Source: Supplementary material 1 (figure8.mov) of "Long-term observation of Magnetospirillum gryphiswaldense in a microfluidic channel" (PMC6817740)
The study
The authors hold single magneto-tactic bacteria (strain MSR-1, which carry a chain of magnetosomes and swim with flagella) in view inside a sealed glass microfluidic chip, using a magnetic field to steer them, and follow their swimming one bacterium at a time over long periods.

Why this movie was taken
It is the example recording of one tracked bacterium. The channel is only 5 µm high, so that cells stay in focus. A motorised permanent magnet under the chip makes an in-plane field whose direction is turned through a programmed, repeating sequence; operators can override it by hand to correct drift. Reflected-light microscopy, 20× lens, blue LED (470 nm); no fluorescent marker or stain, single grey panel. The camera recorded at 10 frames per second, 180 nm per pixel; whether the movie keeps this speed and scale is not stated. No clock or scale bar is visible in the frames supplied. The small ringed spot is not identified in the paper.

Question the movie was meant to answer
How does a single bacterium move and orient itself while the direction of the magnetic field is changed?

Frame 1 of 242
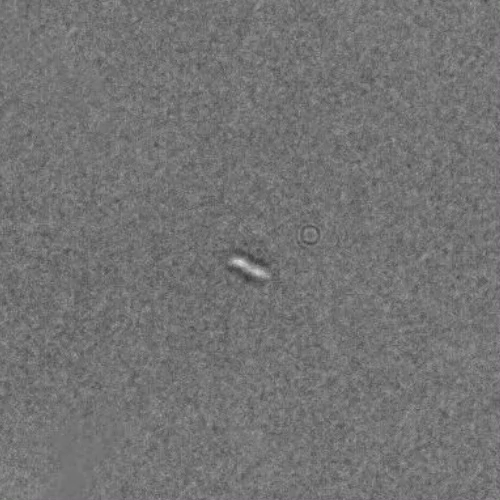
A single *Magnetospirillum gryphiswaldense* cell lies in a shallow chamber, and its gently S-curved body fits the short helix of a spirillum. From other work, MSR-1 builds magnetite crystals inside membrane vesicles, the magnetosomes, and a MamK filament holds them in a chain along the cell's long axis. The chain acts as a compass needle fixed to the cell, so an external field turns the whole body passively, even a dead one. Thrust comes separately, from a rotary flagellum at each pole. When the motors switch direction, the cell can back up along the same axis without turning round. In nature this probably reduces the search for low-oxygen water to a line, with aerotaxis choosing the direction along it.

The experiment separates these two systems: the field direction is rotated while the cell swims, testing how closely the body axis follows magnetic torque against viscous drag, and whether the flagella keep driving it forward.

At this moment the cell lies obliquely and in focus along its length, so its axis is close to the chamber plane, as an in-plane field would favour. Neither flagella nor magnetosomes are resolved, and the two poles look alike, so one frame cannot show which pole leads or whether the cell is swimming. The nearby ringed spot remains unidentified.

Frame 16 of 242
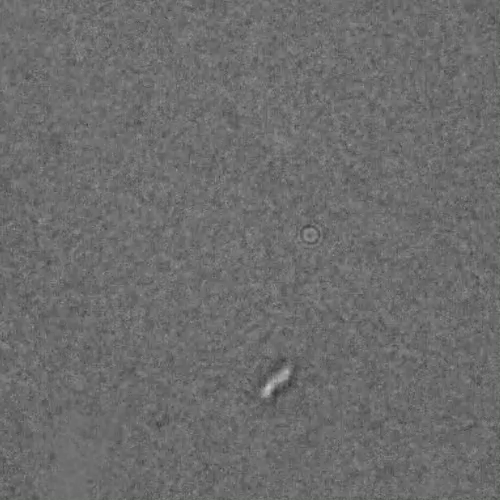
The cell is swimming and being turned at the same time. It drives itself along its own axis while that axis swings through a little over 100° in the chamber plane, so its path curves into an arc about three body lengths long. At each point it travels roughly along its body, with the same pole in front and no sign of backing up or sideways drift. This settles the earlier uncertainty about which pole leads: it is the one that started nearer the ringed spot. That spot stays put, so bulk flow or stage movement is unlikely to be carrying the cell.

Speed stays fairly even through the turn, so flagellar thrust probably continues while magnetic torque on the magnetosome chain rotates the body against viscous drag. The gradual turn fits a rotating field, but the field direction is not shown, so any lag cannot be measured. Hydrodynamic circling near a wall could also contribute; turns that repeat with the field sequence would favour magnetic steering.

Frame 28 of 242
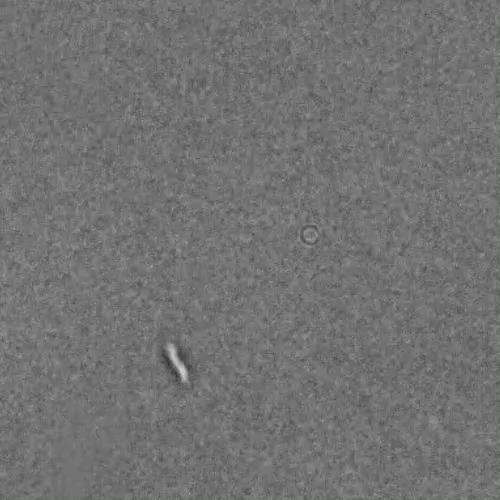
The bacterium keeps swimming with the same pole leading while its axis turns by roughly another 105-110°, so it first crosses the chamber and then heads back along the other side of the arc. Its path of nearly three body lengths follows its changing axis closely, without visible skidding. That is expected at this scale, where drag dominates and inertia is negligible: flagellar thrust acts along the body, so whatever rotates the axis steers the cell.

Advance and rotation both stay steady. The apparent stalls come from each camera image being held for two or three movie frames; between distinct images the cell covers about 0.6 body length and turns about 20° throughout, so neither flagellar motors nor steering pause. The steady turn fits torque from a smoothly rotating field but does not exclude wall-induced circling.

The body's bends also change appearance, probably because the helical cell rolls about its long axis, counter-rotating against its flagella.

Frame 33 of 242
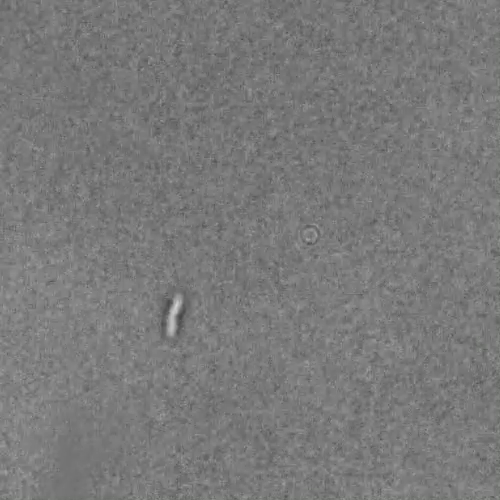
The bacterium continues its loop under flagellar thrust, advancing a little over one body length behind the same leading pole while its axis turns about another 40°. Its path still bends with its axis, without visible backing up or sideways skidding, as expected when thrust acts along the body and torque on the magnetosome chain steers it.

The cell seems to halt twice and then jump, but the background grain is frozen with it, so these are repeated frames rather than motor pauses. Speed therefore has to be read between distinct images, and there are only two such steps here.

The turn per body length is close to that in the earlier stretches. A smoothly rotating field would give this at steady speed, but so would wall-induced circling; a straight run or reversed turn would separate them better. The S-shaped outline flattens and changes its bend, which still fits a helical body rolling as it swims.

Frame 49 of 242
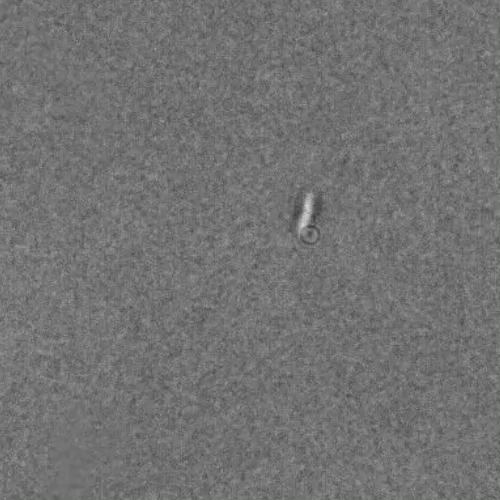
The bacterium now reverses the sense of its turn without reversing its swimming. Behind the same leading pole, its axis first swings about 60-65° further in the loop's original sense. The axis then swings back by as much, so its path of roughly four body lengths becomes an S. The cell keeps advancing through the switch without visible skidding, as expected if flagellar thrust continues while the torque on the magnetosome chain changes sign.

This is the counter-turn that was missing earlier, and it weakens wall-induced circling, which should keep one sense for a cell swimming forward beside one surface. The chamber's background light offers an independent clue: it brightens up to the switch, then retraces its course, with its turning point about one camera image before the cell's. In reflected light this probably reports the magnet moving under the chip and then reversing. If so, the cell follows about 20° behind.

The cell has brushed past the ringed spot, which its trailing end still overlaps and which does not move. The counter-turn began before this contact and does not clearly tighten there, so a collision is unlikely to have caused it.

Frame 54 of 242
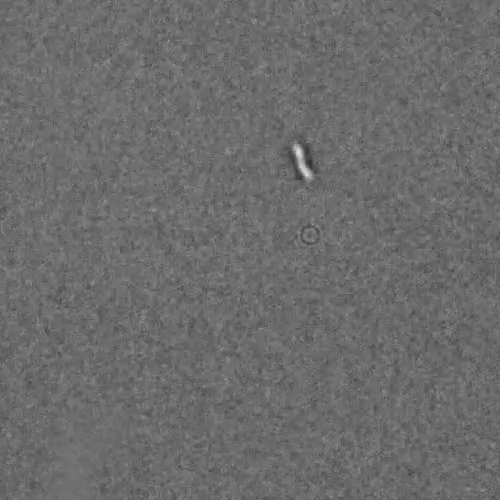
The bacterium continues the counter-turn, with the same pole leading and flagellar thrust still pushing it along its changing axis. Its axis turns another 35° or so over about one and a third body lengths, bringing the total counter-turn to roughly 100°. This sustained rotation favours continued torque on the magnetosome chain over a brief wobble or rotational diffusion, although a wall effect remains possible because the field direction is not shown.

The cell's trailing end has cleared the ringed spot, and the turn continues at a similar rate with more than a body length between them. This further weakens a collision as the cause. The spot remains in place, and the cell swims away without visible tethering or slowing.

The body changes from nearly straight to smoothly bowed, then shows a stronger bend in its rear half. A rolling helix seen from different sides would look like this, though slight flexing cannot be excluded.

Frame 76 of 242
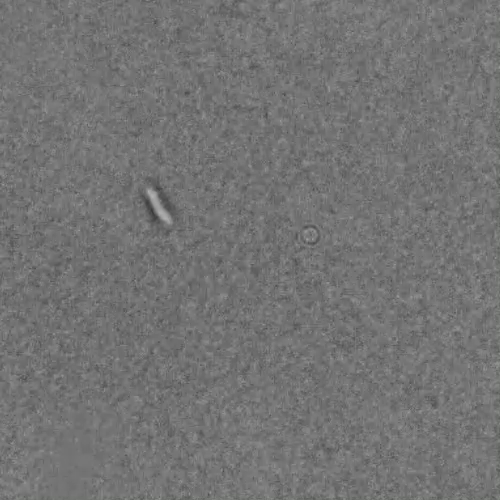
The bacterium extends its counter-turn into most of a loop, swimming about six body lengths behind the same leading pole while its axis swings through another 190° or so. It is now heading back along the far side of the arc, and the counter-turn totals nearly 290°. That rules out one simple cause: a magnetosome chain realigning with a single new, fixed field direction would stop within 180°. If magnetic torque is steering, the field itself must have kept rotating, with the cell following it.

Travel stays along the body axis. Between distinct images the axis still turns about 21°, as in the first loop, but the cell now covers roughly 15% more distance, so the curve is wider: about 31° per body length instead of about 36°. Wall-induced circling should turn the cell faster when its flagella drive it faster. An unchanged turning rate at higher speed therefore favours an outside pacemaker such as the field, although a change in distance from the wall could also widen a circle. Alternating short and long advances come from repeated frames, not motor pauses.

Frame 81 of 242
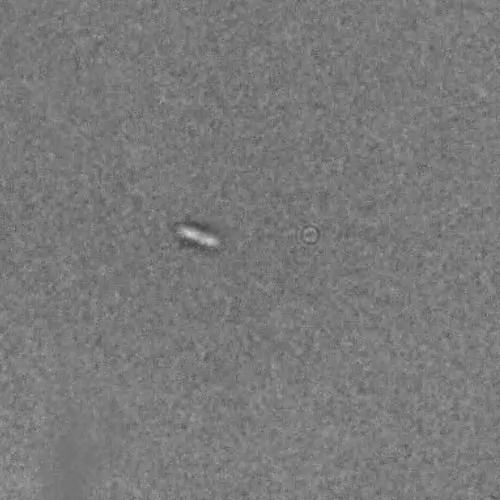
The bacterium has almost closed its loop. Flagellar thrust carries it a little over one body length behind the same leading pole, and its axis turns another 35-40° in the same sense, so the counter-turn now totals about 325°. It travels along the average of its old and new axes, which again means no visible skidding, and it is heading back toward the stationary ringed spot. Its apparent halts are repeated frames, so they do not show motor pauses.

The turn still costs about 30° per body length, which gives a curve with a radius of roughly two body lengths. If the magnetosome chain is steering, swimming speed and field rotation rate together set that radius. A field turning too fast for magnetic torque to overcome drag should make the cell slip and rock backward. No rocking appears, so the cell is probably following the field in step, a little behind it. Wall-induced circling would also give a steady curve over so short a stretch.

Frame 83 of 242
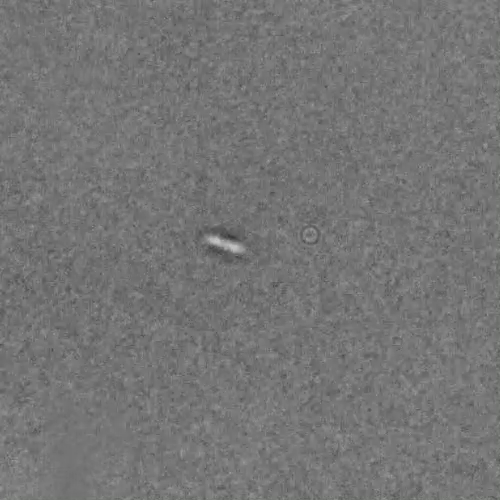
The bacterium advances without net rotation, so its turn has paused or is switching sense. Flagellar thrust carries it about two-thirds of a body length behind the same leading pole, along its axis, which changes by only a degree or so, within the uncertainty set by the body's changing bends. At the loop's earlier rate, that distance should have brought about 20° of rotation.

Only one real step occurs here. A brief stop of the field could flatten it, but so could a reversal midway, with the last of one turn cancelling the first of the next. The background light had been rising as at the previous switch and has now started to fall, which suggests the magnet under the chip has already turned back, with the magnetosome chain following slightly late. The same straight step appeared at that first switch, so a reversal is the likelier reading. Wall-induced circling gives no reason for either. The ringed spot is still more than a body length ahead, so contact is not the cause.

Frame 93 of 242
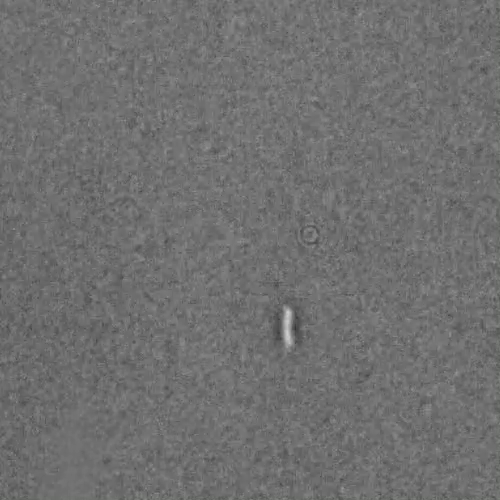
The bacterium has reversed its turn a second time and resumed the sense of its first loop, still with the same pole leading. The near-straight step just before was therefore the switch itself. Flagellar thrust carries the cell about two and a half body lengths while its axis swings roughly 70°, bending its path away from the ringed spot. It never touches the spot, so contact did not cause the turn.

The symmetry is informative: the first loop turned the cell about 320°, the counter-loop about 325°, and each took close to 20° between distinct images. Wall-induced circling would need well-timed switches between the two walls to match this. A programmed field rotating back and forth, with torque on the magnetosome chain holding the axis to it, explains it more simply. The background light, now fading back as it did after the first switch, supports this as an indirect sign of the moving magnet.

The cell does not back up at either switch, so turning the other way apparently requires no reversal of its flagellar motors.

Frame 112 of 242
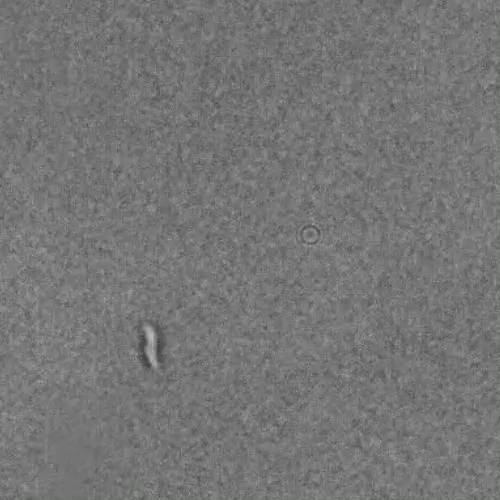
The bacterium carries its third turn past a half circle, with flagellar thrust still driving the same pole forward. It swims nearly five body lengths while its axis rotates another 170° or so, taking this turn to about 240°. One realignment of the magnetosome chain with a new, fixed field would end within 180°, so if magnetism is steering, the field must again have kept rotating.

Averaged over enough frames to smooth out repeats, the axis turns about 9° per frame, close to the rate in the long counter-turn. Equal rates in opposite senses are expected if the field sets the pace and magnetic torque keeps the cell in step. Each body length now brings nearer 35° than 30°, a slightly tighter curve that could reflect slower swimming, though measurement error could explain it.

The path still follows the axis without visible skidding or backward rocking. If the earlier pattern repeats, the next reversal should come after roughly another 80°; continued circling would weaken the idea of a regular back-and-forth programme.

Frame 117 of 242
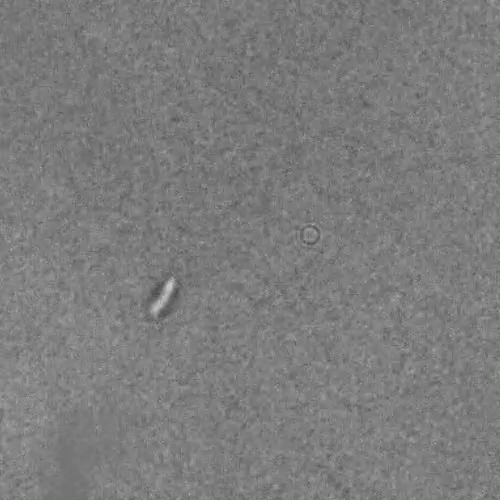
The bacterium continues its third turn under flagellar thrust, covering about one and a fifth body lengths behind the same leading pole. Its axis rotates another 35-40° in the same sense, bringing this turn to roughly 275-280°. No reversal has appeared, but none was due yet: if this turn matches the first two, about 40° remains.

The curve is back to just over 30° per body length, so the slightly tighter bend in the last stretch was more likely measurement error than slower swimming. Only two real steps occur here, the rest being repeated frames. They cover nearly equal distances with similar rotations, as expected if steady thrust continues while magnetic torque keeps the magnetosome chain following a rotating field. Wall-induced circling would look the same over so short a stretch.

The outline passes from S-shaped to bowed to almost straight, again fitting a rigid helical body rolling as its flagella turn.

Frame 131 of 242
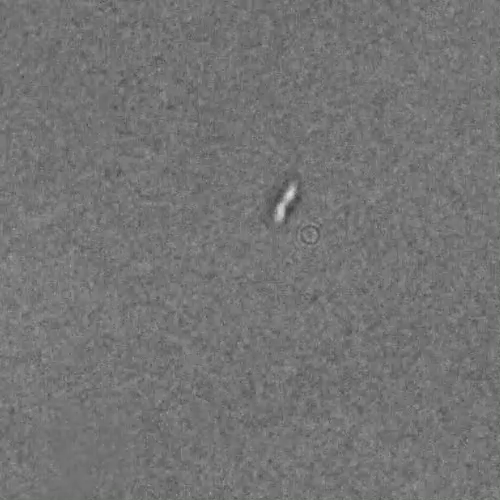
The bacterium reverses its turn a third time, close to where the earlier pattern predicted. Its axis swings another 40-45° in the third turn's sense, completing roughly 325°, barely rotates for one real step, then turns back by about 45°. The three reversals fall about 41 frames apart, with similar turns between them. Each also comes about one camera image after the background light turns back, as expected if the light reports the magnet and the magnetosome chain follows it roughly 20° behind. This regularity strongly favours a programmed, back-and-forth field rotation over chance switches between walls. Loops of opposite sense make a figure of eight that brings the cell back near its starting area, probably helping to keep it in view.

Advance stays nearly even through the switch: the cell swims almost four body lengths behind the same leading pole, along its axis. Flagellar thrust therefore seems unaffected when the presumed magnetic torque changes sign, as expected if the two systems act independently. The reversal begins with the cell more than a body length from the ringed spot, and the cell then passes beside it without contact, so collision again is not the cause.

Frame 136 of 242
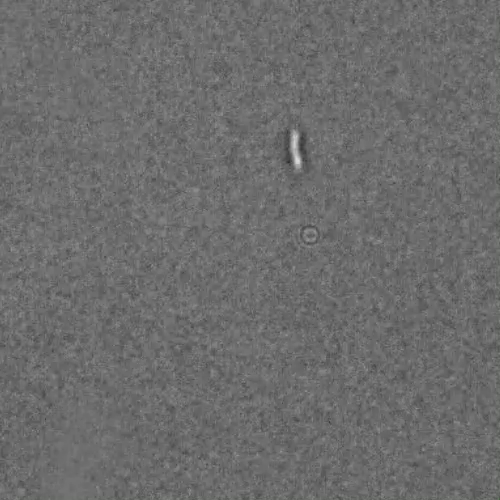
The bacterium continues its fourth turn under flagellar thrust, swimming about one and a third body lengths behind the same leading pole while its axis rotates another 35° or so in one sense. This brings the new counter-turn to roughly 80°. The cell moves along the average of its old and new axes, again without visible skidding, and leaves the ringed spot more than one and a half body lengths behind.

The two real steps cover similar distances with similar rotations, as expected if thrust stays steady and torque on the magnetosome chain keeps the axis following a rotating field. The turn per body length is slightly below 30°, but the body's bends make that difference uncertain.

Those bends are informative: the body bows first to one side, then to the other, while the turn keeps its sense. A fixed curve in the body is therefore unlikely to be steering the cell; a rolling helix explains the change better. If the pattern holds, this turn should continue for another 240° or so.

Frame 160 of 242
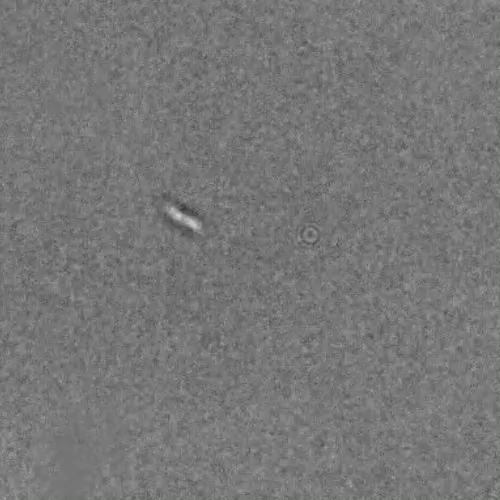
The bacterium has almost completed its fourth loop. Flagellar thrust drives the same leading pole forward for nearly seven body lengths, while the axis rotates about another 230° in one sense. The turn now totals roughly 310°, past the 180° limit for realigning with a single new, fixed field, so a magnetosome chain that is steering must again be following a field that keeps rotating.

The match to the second turn, about 325° in the same sense, supports a programme that repeats in both directions, with the cell staying in step. The average rate, a little over 9° per frame, also agrees with earlier loops, and no backward rocking or skidding appears. Advance and rotation halve together twice, as repeated frames would produce, so these are probably not motor pauses.

The cell is again heading toward the ringed spot, still more than two body lengths away. No reversal is visible yet; the pattern predicts one within the next few frames, before contact.

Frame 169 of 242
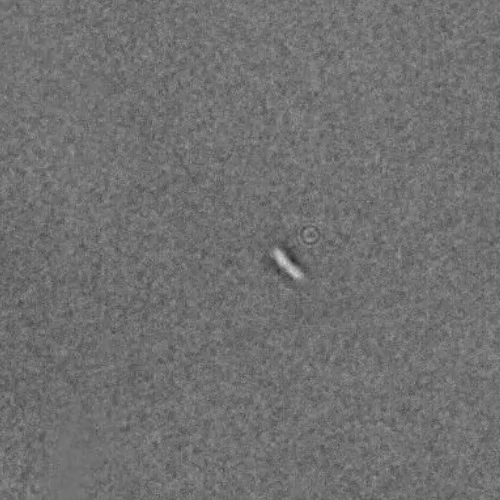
The bacterium reverses its turn a fourth time, about 41 frames after the third, as the earlier pattern predicted. Its axis swings a further 15-20°, completing a loop of roughly 325-330°, then barely rotates over about two-thirds of a body length before turning back by some 30°. A single flat step has marked every reversal. It does not require the field to stop: a switch halfway between two camera images would make opposite rotations cancel. The background light again turns back about one image before the cell, as expected if the magnetosome chain trails the field.

Flagellar thrust appears unaffected: the same pole leads for nearly three body lengths, and the real steps are about equal before, during and after the switch.

The cell again veers as it nears the ringed spot, so one might suspect avoidance. But all four reversals came about two body lengths from the spot, with the cell pointed roughly toward it. After two of them, including the first, the cell turned toward or alongside the spot, and once brushed it. The shared timing fits a repeating field programme better.

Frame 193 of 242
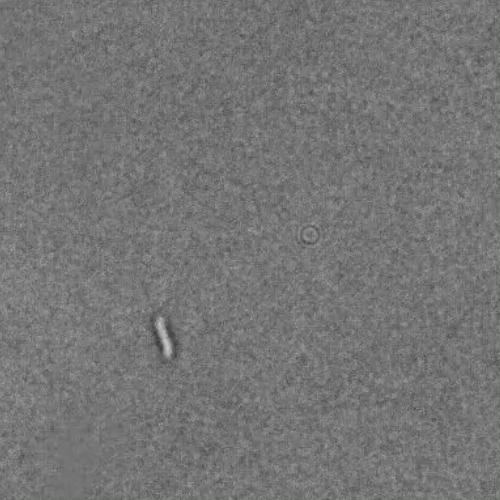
The bacterium is repeating its third turn almost on schedule, which suggests that an outside cue sets its orientation. Flagellar thrust carries it about seven body lengths behind the same leading pole while its axis rotates another 205-210° in one sense, bringing this fifth turn to roughly 240°. The third turn had reached the same angle about the same number of frames after its reversal.

That match implies no net slippage from one cycle to the next: the magnetosome chain is probably keeping a nearly constant lag behind the rotating field, with magnetic torque large enough to overcome drag.

The cell is now swimming nearly 20% faster than in its first loop, judged by the distance between distinct images, yet its axis still turns about 21° per image. The curve has therefore relaxed from about 36° to 30° per body length. Wall-induced circling should speed up with the flagella, so it fits this less well. Why thrust has risen is not shown. No skidding or backward rocking appears, and the intervals in which advance and rotation halve together contain repeated frames.

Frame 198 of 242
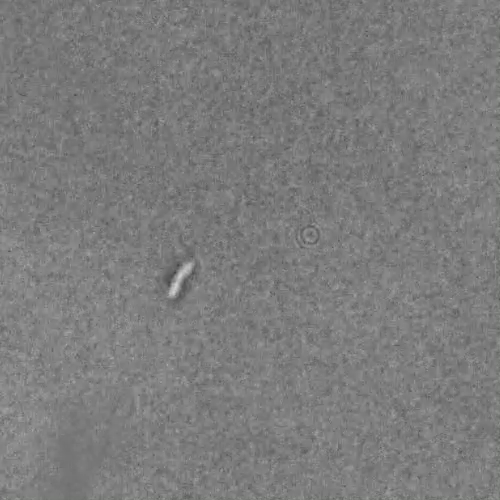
The bacterium carries its fifth turn on to roughly 285°, still in step with the earlier cycle: the third turn had reached nearly this angle about the same number of frames after its reversal. Flagellar thrust moves it about 1.5 body lengths behind the same leading pole while its axis rotates another 45° or so, without backing up or visible sideways skidding.

The average is again about 9° per movie frame, but each camera image is held for 2.4 frames on average, so the axis turns a little over 20° per image. At 10 images per second that is roughly 200° per second. Published average moments and drag for MSR-1 work out to about a millitesla or less for turning a typical cell this fast (PMC5472611). The field strength, this cell's own moment and the extra drag from the walls are not given, so whether it has torque to spare cannot be judged from the rate alone.

More advance and more turning fall in the later, shorter part of the interval. Repeated frames explain this better than a motor pause, which should not slow magnetic rotation. No reversal has appeared; if the pattern holds, about 40° remains.

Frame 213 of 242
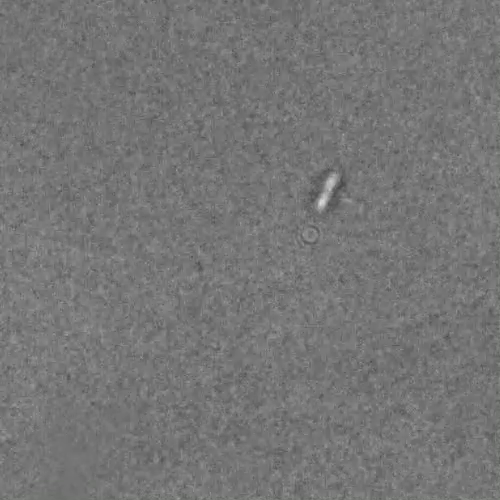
The bacterium makes its fifth reversal on schedule, about 41 frames after the fourth. Its axis swings another 50° or so, ending this turn at roughly 335°. It then barely rotates over about two-thirds of a body length before turning back by some 55°. The background light again turns back about one camera image earlier. This close match to earlier turns supports a programmed field, with magnetic torque on the magnetosome chain keeping the axis in step. Flagellar thrust continues through the switch: the same pole leads for a little over four body lengths, without backing up.

The cell brushes the edge of the ringed spot just after the switch, as it did after the first reversal, so contact needs a fresh look. The turn had already flattened more than half a body length short of it, and the new turn continues at a similar rate once the cell clears it. The spot does not move, nor does the path kink, so they may lie at different depths. The cell passed beside the spot at the equivalent reversal one cycle earlier, so its orbit nearly closes, as a repeating field would produce.

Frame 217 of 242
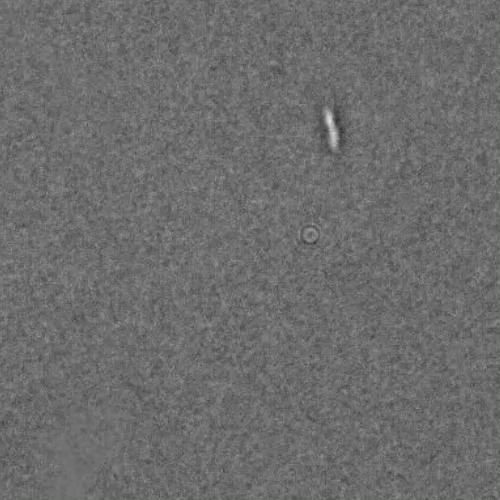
The bacterium settles into its sixth turn, still swimming with the same pole leading. Flagellar thrust carries it almost one and a half body lengths while its axis rotates another 30-35°, bringing this turn to roughly 90°. The fourth turn, one full cycle earlier, reached about the same angle at this stage. That repeatability suggests a continuing external reference: thermal rotation alone would probably turn an unsteered cell of this size by tens of degrees within seconds, so errors would build up over a cycle. Magnetic torque on the magnetosome chain would keep correcting them.

The cell is now two body lengths beyond the ringed spot, without visible tethering or slowing, and keeps turning, so the overlap probably left no lasting effect. Only two real steps occur; they cover nearly equal distances. The second shows slightly more rotation, but the changing bends of the rolling body make that uncertain. If the rhythm holds, the next reversal falls near or just after the movie's end.

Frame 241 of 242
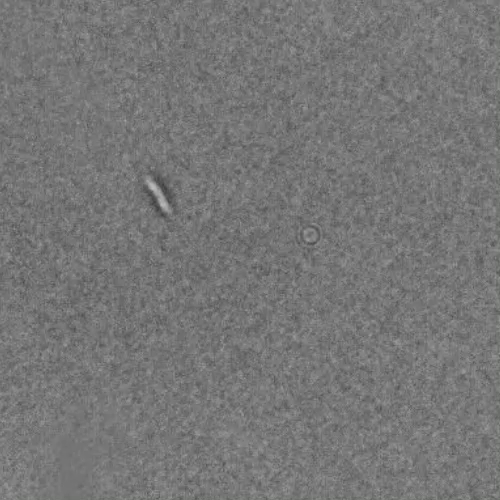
The bacterium has nearly completed its sixth loop, with the same pole leading and flagellar thrust carrying it about seven body lengths. Its axis rotates another 200° or so in one sense, bringing this turn to roughly 290°. The fourth turn had reached about 310° at this stage, a gap small enough for the slightly earlier phase and the uncertainty of a bending body. If magnetic torque is steering, the field must again have kept rotating past 180°, with the magnetosome chain following in step. Advance and rotation fall together twice, because of repeated frames.

The cell is more than three body lengths from the ringed spot, farther than one cycle earlier, because its loop has widened. It now swims about 25% faster than in the first loop while its axis turns at almost the same rate, so the loop radius has grown from about 1.6 to just over two body lengths. A field sets direction and turning rate but not speed, which the flagella still control.

Altogether, the cell keeps swimming forward along an axis that an outside cue, almost certainly the field, turns back and forth. No sixth reversal has appeared, and the movie is about to end before showing a full one.

